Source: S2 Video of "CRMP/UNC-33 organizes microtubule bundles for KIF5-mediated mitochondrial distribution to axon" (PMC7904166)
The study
The authors use the branched mechanosensory PVD neuron of living C. elegans to ask how motors, transport regulators and microtubule organisation affect where mitochondria are found in the cell body, dendrites and axon. A PVD neuron has an anterior and a posterior primary dendrite, and an axon that runs to the ventral nerve cord.

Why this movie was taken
It is the wild-type recording, made for comparison with a mutant. Green is TOMM-20::GFP, a mitochondrial marker expressed in PVD from the Pdes-2 promoter (line ntuIs1). The line also carries a red membrane marker, which is not visible here. Single panel, Airyscan confocal, mid-L4 worm immobilised with levamisole. The paper orients worm images anterior left, ventral down; no structures are labelled in the frames, and the paler round green spots are not identified. 15 frames over about 10 min (printed clock 0 to 10:02), roughly 43 s apart. Scale bar 5 µm.

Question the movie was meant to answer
How do mitochondria in the different parts of a wild-type PVD neuron behave over about ten minutes?

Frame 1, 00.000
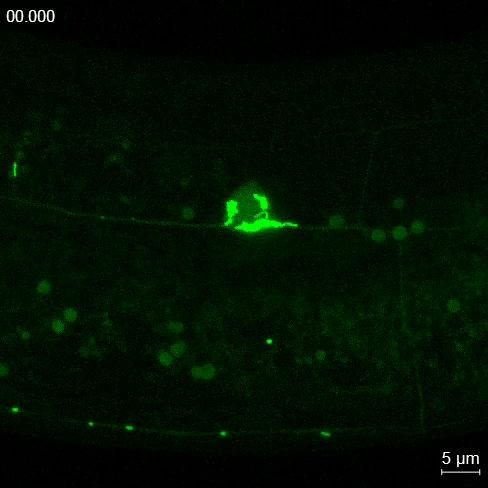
PVD is a mechanosensory neuron whose thin, branched dendrites and long axon must be supplied with mitochondria, largely from the cell body. In neurons generally, kinesin-1 carries mitochondria toward microtubule plus ends and dynein toward minus ends, while adaptors and anchors decide which ones travel and which stay. Other work shows plus-end-out microtubules in the PVD axon and mostly minus-end-out ones in the anterior dendrite (PMC7159925), so the same motor drives opposite directions in the two. TOMM-20::GFP marks the mitochondrial outer membrane, and this wild-type recording sets how much movement is normal.

At the start, the cell body holds most of the mitochondria in view, packed in clumps around a dimmer centre, probably the nucleus. The mass at its base tapers into the start of the posterior dendrite. Beyond that, the primary dendrites carry only faint signal, with a couple of weak specks anteriorly. A short rod lies dorsal to the anterior dendrite, probably in a secondary branch. A thin process descends from the posterior dendrite to the ventral cord and is probably the axon. Along the cord, five small, separate mitochondria sit spaced out, probably in this axon, though a second faint labelled process runs beside it. A lone punctum between soma and cord lies off the descending process, so its branch is unknown. The paler round bodies are possibly gut granules. One frame cannot show which mitochondria are moving.

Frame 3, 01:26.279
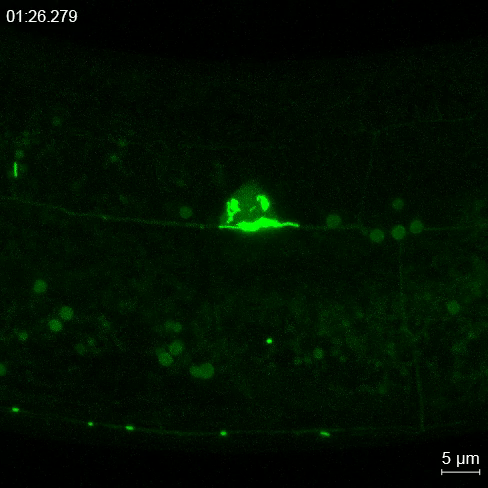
Mitochondria in the cell body are rearranging while those already out in the processes hold position. Between 43 s and 1:26 the mass at the base of the soma gains a thin tubule reaching into the start of the anterior dendrite, a little over 2 µm beyond its earlier edge. This is probably a motor pulling a mitochondrion along microtubules, perhaps dynein if minus ends point outward here, though a shift in focus or a reshaped network could contribute. A looped tubule between the base and the posterior clump is gone by 43 s, leaving a short separate piece over the probable nucleus, so the network is also changing its connections. It has not yet exported anything clearly.

The five ventral mitochondria and the lone punctum stay put, as expected if they are anchored. So does the short rod dorsal to the anterior dendrite, probably in a secondary branch. One faint anterior speck disappears and another appears nearer the soma by 43 s. That could be retrograde movement, but frames this far apart cannot link them. The paler bodies drift slightly relative to PVD, supporting a separate tissue such as gut.

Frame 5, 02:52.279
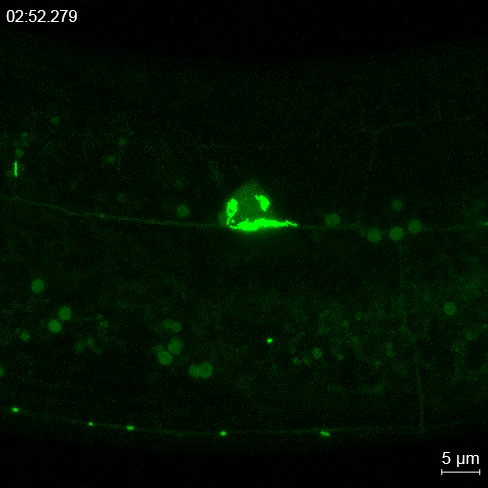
The cell body has withdrawn its anterior mitochondrial tubule instead of sending it off as cargo. The tubule still reaches into the anterior dendrite at 2:09, slightly further than before, but by 2:52 its tip is roughly 1.5 µm closer to the soma. A thin looped strand now runs between the base and the anterior clump. This could be motor release, an opposing motor, or fusion pulling the tubule back into the network. A small focus shift could hide part of it, and with 43 s between frames a departed fragment could already have left view, though none appears along the dendrite.

The posterior tubule holds its reach. A bright mitochondrion appears far out on the posterior dendrite, at the edge of view, only at 2:52. It may be arriving from the tail side, but one frame gives no direction.

The ventral mitochondria, lone punctum and secondary-branch rod remain in place for a second interval, strengthening the case for stable anchoring.

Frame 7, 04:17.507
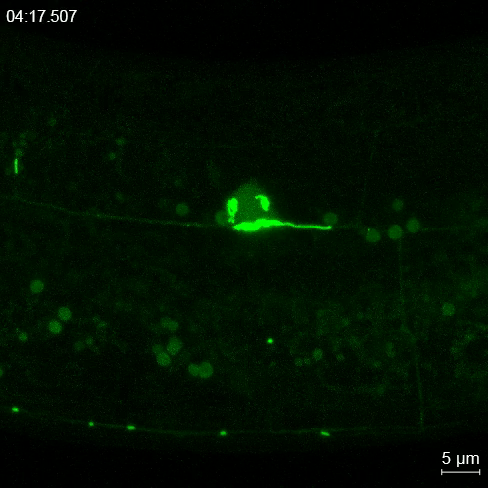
The cell body is now pushing mitochondria into the posterior dendrite. Its posterior tubule, steady until 2:52, advances about 1.5 to 2 µm by 3:34 and nearly 3 µm more by 4:17, becoming a long, thin strand still joined to the base. Continuous extension from the basal mass suggests a motor pulling at the tip, though the whole network may also be sliding. Kinesin-1 is a plausible candidate, since other work reports mostly plus-end-out microtubules in this dendrite. The average, about 0.05 µm/s, is well below typical motor speeds, probably because of tethering to the network or pauses. The base's anterior edge retreats slightly, and its strand to the anterior clump is no longer continuous, as if mass is shifting posteriorly.

The bright mitochondrion at the far posterior edge is gone by 3:34. Fainter specks nearer the soma at 3:34 and 4:17 could mark inward travel, but their identity is uncertain. The ventral mitochondria, lone punctum and secondary-branch rod remain stationary, so movement is concentrated near the soma.

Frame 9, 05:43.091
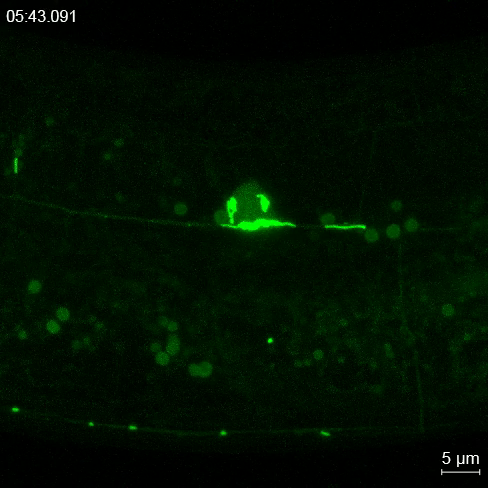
The cell body has exported a mitochondrion into the posterior dendrite. The strand is still joined at 5:00, its tip only about 1 µm further out. By 5:43 it is a separate rod just over 5 µm long, with a gap of nearly 4 µm behind it and its tip another 3.5 µm along. The base keeps its original short posterior tubule, and the rod's length matches the strand added beyond it, which suggests that it broke near the base. In other wild-type PVD neurons, somatic tubules extend, pinch off a distal piece and send it away, and about a third of extensions end in such fission (PMC7782850). Fission by DRP-1 while a motor, perhaps kinesin-1, pulled is therefore a likely route here, but an outer-membrane marker cannot exclude two abutting mitochondria sliding apart. The tip averaged about 0.08 µm/s in the interval that includes release, against 0.02 to 0.07 µm/s in the three steps while joined, so this only weakly supports tethering as the brake.

The base also re-extends a thin tubule about 1 to 1.5 µm anteriorly between 5:00 and 5:43. This could be renewed motor pulling or recoil after the break. The ventral mitochondria, lone punctum and secondary-branch rod stay essentially in place, so transport and anchoring coexist in one neuron.

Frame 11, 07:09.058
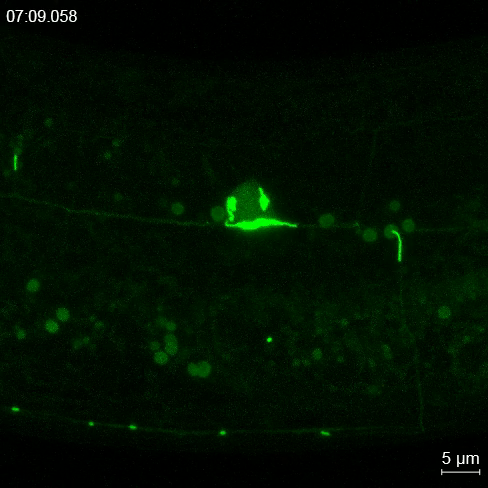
PVD is steering the exported mitochondrion out of the primary dendrite and into a ventral branch. By 6:25 the intact rod has moved roughly 5 µm and its leading end bends ventrally. By 7:09 it has advanced about another 3 µm, with most of its length in the branch and its tail still rounding the corner. Net speeds near 0.11 then 0.07 µm/s, without reversal between frames, suggest motor transport along microtubules entering the branch. The turn may slow it, but pauses could too.

This thin process descends to the ventral cord and turns anteriorly toward the five mitochondria, so it is probably the axon. That would fit kinesin-1 moving cargo along plus-end-out microtubules. A second faint process in the cord continues past the junction, so the five cannot be assigned to this axon with certainty.

A much fainter speck left behind in the posterior dendrite, near the base of a dorsal branch, shifts about 1 µm away from the soma between 6:25 and 7:09. It may be a small mitochondrion, but it is too dim to identify. The soma's anterior tubule shortens by roughly half a micrometre at most, while its posterior tip holds. The ventral mitochondria, lone punctum and secondary-branch rod remain stationary.

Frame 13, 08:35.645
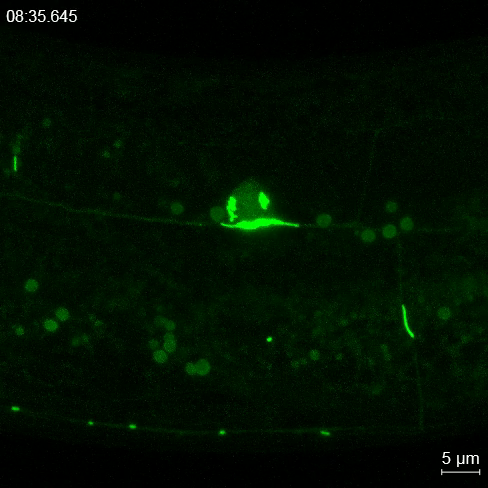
The exported mitochondrion runs fast down the probable axon and then stalls about 12 µm short of the cord. Once its tail clears the corner, it covers nearly 10 µm by 7:52, an average of 0.23 µm/s and the fastest step so far, then advances only about 0.3 µm by 8:35. The speed-up past the turn fits the idea that the corner held it back, but the near stop in a straighter stretch shows that speed also varies for other reasons. Its roughly 5 µm length is preserved, so it travelled and stopped as one unit.

It stops at a kink where the process slants posteriorly. Motors may have paused at microtubule ends there, or a docking factor may be holding it, but detachment or opposing dynein would look the same. Two frames cannot separate a pause from permanent anchoring.

The faint speck in the posterior dendrite moves on by about another 1 µm at 7:52 and is no longer visible at 8:35. The soma re-extends its anterior tubule by nearly 1 µm by 7:52, then holds, so it repeatedly probes this dendrite without visible export. Its posterior clump draws in a dorsal spur. The ventral mitochondria, lone punctum and secondary-branch rod remain stationary.

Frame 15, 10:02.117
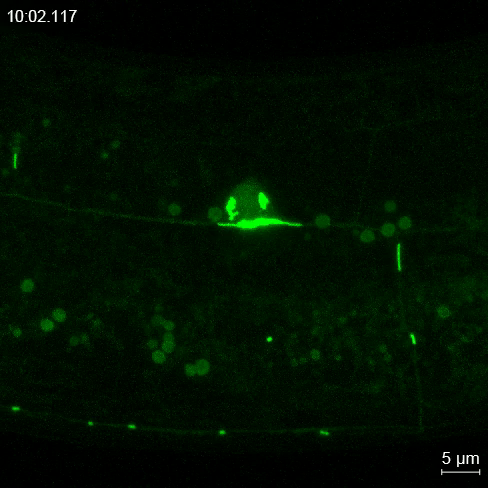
PVD's exported mitochondrion splits in two, leaving a short piece deep in the probable axon while the rest turns back toward the dendrite. By 9:19 a fragment just over 1 µm long sits where the stalled tip was, and the other piece, about 4 µm, has pulled back 3 µm. By 10:02 it has reversed another 5 µm or so, ending about 2 µm from the primary dendrite, while the fragment creeps ventrally by under 1 µm. DRP-1 fission is likely, perhaps under tension between a held tip and dynein pulling toward minus ends. The frames cannot order split and reversal, and two abutting mitochondria could also have parted, though the rod looked continuous while stalled. The held tip favours local docking over simple motor detachment, though the fragment's creep argues against rigid anchoring.

The fragment is closer in size to the five small ventral mitochondria, although still longer than any of them, so division en route might help supply that stationary population. Those five, the lone punctum and the secondary-branch rod remain in place throughout, while the soma's tubules extend only slightly.

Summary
PVD keeps most of its mitochondria in the cell body, holds a sparse, nearly stationary set in its processes, and occasionally exports one. From 0 to 2:52, the soma's basal network extended a tubule into the anterior dendrite and withdrew it without visible export. A posterior tubule began advancing between 2:52 and 3:34. By 5:43 it had become a separate rod about 5 µm long, probably through fission near the base. The rod entered a ventral branch by 7:09, covered nearly 10 µm by 7:52 and stalled by 8:35. By 9:19 it had divided into a short piece near the stall site and a longer piece that travelled back, ending about 2 µm from the primary dendrite at 10:02. Kinesin-1 outward and dynein inward would fit an axon with plus-end-out microtubules, but no motor was observed. The five ventral mitochondria and the lone punctum stayed within about 0.5 µm and the secondary-branch rod within about 1 µm, as anchoring would predict.

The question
The movie answers this partly. Somatic mitochondria remodel continually, while most resolved mitochondria in processes barely move (compare 0 with 10:02). One mitochondrion clearly left the soma (4:17 to 5:43), travelled into the probable axon (7:09 to 7:52), stalled (8:35), divided and partly reversed (9:19 to 10:02). The dendritic evidence is thinner: faint specks come and go in both primary dendrites, and one brief bright mitochondrion appears at the posterior edge (2:52), but frames this far apart cannot link most of them. One cell with a single clear export gives no reliable frequency, and 43 s sampling hides pauses and peak speeds. The axon's identity is inferred, because the membrane marker is not visible, and a second faint process in the cord leaves the owner of the five ventral mitochondria uncertain.

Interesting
The divided mitochondrion's pieces had different fates: the short one stayed distally and the long one reversed. Division may supply small resident mitochondria to the axon. I am confident of the split and reversal, but not of this role. Faster imaging in wild type and *drp-1* mutants, with photoconverted mitochondria, would test it.

The basal network extended tubules several times but released only one mitochondrion, which moved faster on average after separation, though it also stalled. In other wild-type PVD neurons about a third of extensions lead to fission and transport (PMC7782850), so release may limit export. Confidence is moderate, since focus shifts could mimic some extensions. A matrix marker would show whether separation is true fission, and cutting a stretched tubule by laser should release it if tethering is limiting.

The probable axon leaves the posterior dendrite roughly 17 µm from the soma, so axonal cargo first travels through dendrite and then turns. Both the posterior dendrite and the axon are reported to have mainly plus-end-out microtubules (PMC7782850), so polarity alone would not tell cargo which way to go at this junction. Adaptors or other track differences might, or the choice might be random. The route is clear, but selective sorting is a guess from one passage. Scoring many arrivals with a visible membrane marker, in wild type and in mutants of transport adaptors such as *ric-7*, would test it.

